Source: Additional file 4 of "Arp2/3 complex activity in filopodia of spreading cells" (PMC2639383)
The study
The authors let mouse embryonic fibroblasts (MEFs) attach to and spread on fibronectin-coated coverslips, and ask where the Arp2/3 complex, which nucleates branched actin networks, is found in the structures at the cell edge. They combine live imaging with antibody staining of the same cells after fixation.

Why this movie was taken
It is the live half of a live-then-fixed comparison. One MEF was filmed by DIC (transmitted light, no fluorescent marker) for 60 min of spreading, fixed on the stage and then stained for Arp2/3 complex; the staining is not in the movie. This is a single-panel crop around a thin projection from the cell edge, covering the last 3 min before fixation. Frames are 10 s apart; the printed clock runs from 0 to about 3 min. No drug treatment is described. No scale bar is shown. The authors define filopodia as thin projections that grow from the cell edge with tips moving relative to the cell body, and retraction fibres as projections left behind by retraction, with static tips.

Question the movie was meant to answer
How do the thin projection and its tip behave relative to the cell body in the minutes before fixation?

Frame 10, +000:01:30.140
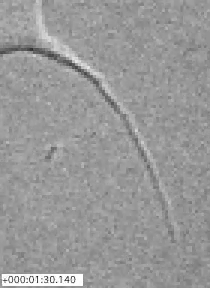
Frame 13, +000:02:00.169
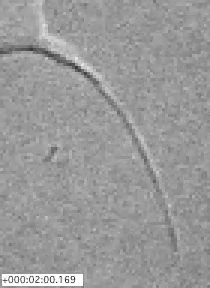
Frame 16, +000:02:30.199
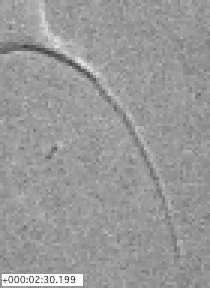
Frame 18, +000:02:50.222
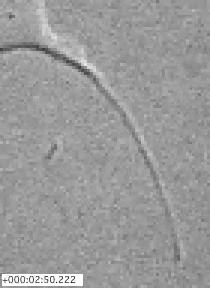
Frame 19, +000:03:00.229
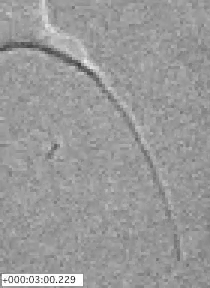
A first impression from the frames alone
A thin sheet grows on one flank of an existing, extending projection and ends with a bowed edge. Seen: a faint thickening at frame 10 becomes a sheet by frames 11-13, is weak around frame 16, then broadens to a clear, outwardly bowed edge in frame 19. The background mentions only the projection and its tip. Established: Arp2/3-branched actin commonly builds lamellipodial sheets, and a membrane held only by tension between two anchors tends to be concave. Inference: a small veil is being pushed out along the filopodium, so the fixed cell may show Arp2/3 at the base flank for a reason separate from the filopodium's own assembly. That could affect how the staining is read.

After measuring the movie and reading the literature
A small sheet grows beside a filopodium's base
In one filmed mouse fibroblast, a small flat sheet pushes out along one side of the base of a lengthening thin finger, and the paper's own stain of that cell shows the branched-actin-making Arp2/3 complex on an arc that, by eye, matches the sheet's bowed edge.

What could not be tested comes first. This is one sheet in one cell. The stained image could be compared with the movie only by eye, and no Arp2/3 inhibitor was used, so the driving force is inferred.

A spreading fibroblast is lengthening a curved filopodium just before fixation. In the last 90 s a small sheet appears in the angle between the cell margin and the filopodium's convex flank. The bright zone beside the shaft is about 12-13 px wide until frame 9, about 20 px from frame 11 and about 25 px at frame 19. The next stretch outward widens only at the end, and the shaft beyond it never does. Strip brightness rises from about 5 to nearly 30 grey levels, with controls that do not follow. Drift is under 1 px. The edge bulges outward by about 3 px on average in frames 17-19 against none early; in frames 11-16 the bow is weak. The dip at frame 16 is low contrast, not withdrawal.

The first reader proposed a lamellipodial veil and asked for the Arp2/3 image. The paper prints it. In Figure 2C the base carries one Arp2/3 line on the shaft and an arc that converges with it, resembling the rim in the 60' DIC panel. Passive stretching fits less well, because the sheet precedes the shaft's late 3 px shift and ends convex, but it is not excluded; nor is an upright ruffle.

The idea that base staining is separate from the filopodium is half right. Arp2/3 also sits on the shaft, in distal puncta and at the tip, so the authors' conclusion stands.

Does it recur? No other movie clearly repeats the sheet. In S6 GFP-Arp2/3 builds up on a filopodium base and moves distally, one-sided at two of three sites, but on both flanks at the third and without a wider actin band. S1 shows mostly concave webs. Two fixed cells look similar: Figure 1B at 15 min, and Figure 7C, where a flank patch also takes up labelled actin.

Is it new? Barely. The sheet is printed in Figure 2B without comment. The Discussion says lamellipodial networks sometimes protrude from filopodia, and PMC4167701 describes lamellipodia advancing along filopodium shafts. Against a general route, the authors saw no patch enlarge in 53 filopodia. What remains is a timed example and a caution: Arp2/3 near a filopodium's base can include a lamellipodium under two minutes old.

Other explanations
1. Passive webbing as the margin and bending shaft pull membrane across the angle (about 10%). For: shaft base shifts about 3 px, the margin advances, and the bow is weak before frame 17. Against: the sheet is present in frames 11-14, before the shaft moves; the late edge bows outward; Arp2/3 arc along the edge.
2. Out-of-focus ruffle or fold above the glass (about 7%). For: pale, and DIC gives no height. Against: its edge joins shaft and margin, shaft contrast stays sharp. An upright Arp2/3-rich ruffle is not excluded.
3. DIC contrast, drift or compression artefact (under 2%). Against: flat controls, sub-pixel drift, same sheet in the published figure.
4. Bleb (under 2%). Against (inference): about 100 s growth, flat look, Arp2/3-lined edge.

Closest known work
PMC2639383 (opened; the source): same cell; sheet and stain pictured but not described; lamellipodial networks protruding from filopodia stated as unpublished EM.
PMC4167701 (opened, passages; nearest independent paper): rat embryonic fibroblasts on fibronectin; the lamellipodium advances along and overruns filopodium shaft adhesions. Same: sheet advance along an existing filopodium. Different: follows beta3-integrin, not Arp2/3 on a one-sided veil.
Left as new: only a timed live example (sheet born under 100 s before fixation) with its own Arp2/3 stain.
PMC2910478 (opened, passages): actin-binding proteins vary along filopodia; returned passages show no flank sheet.
PMC3817791, PMC5651867 (search abstracts only): Rac-dependent lamellipodia; Arp2/3 moving along filopodia.
Growth-cone veil motility (Mongiu 2007): seen only as a reference in PMC4167701, not read.

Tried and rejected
A first width measure and a fixed-box brightness test were badly placed, with boxes on the dark shaft line; replaced by normals to a fixed trace. Two tip trackers jumped with noise. Withdrawal at frame 16: tested, rejected. S6 as a full repeat: tested against the inner flank and actin width, downgraded; background green was flat (78-82) and cell-body green fell (164 to 130), so the local rise is not a global brightness change. S1: sampled by eye only, so not evidence of absence. Numerical registration of Figure 2C: not possible.

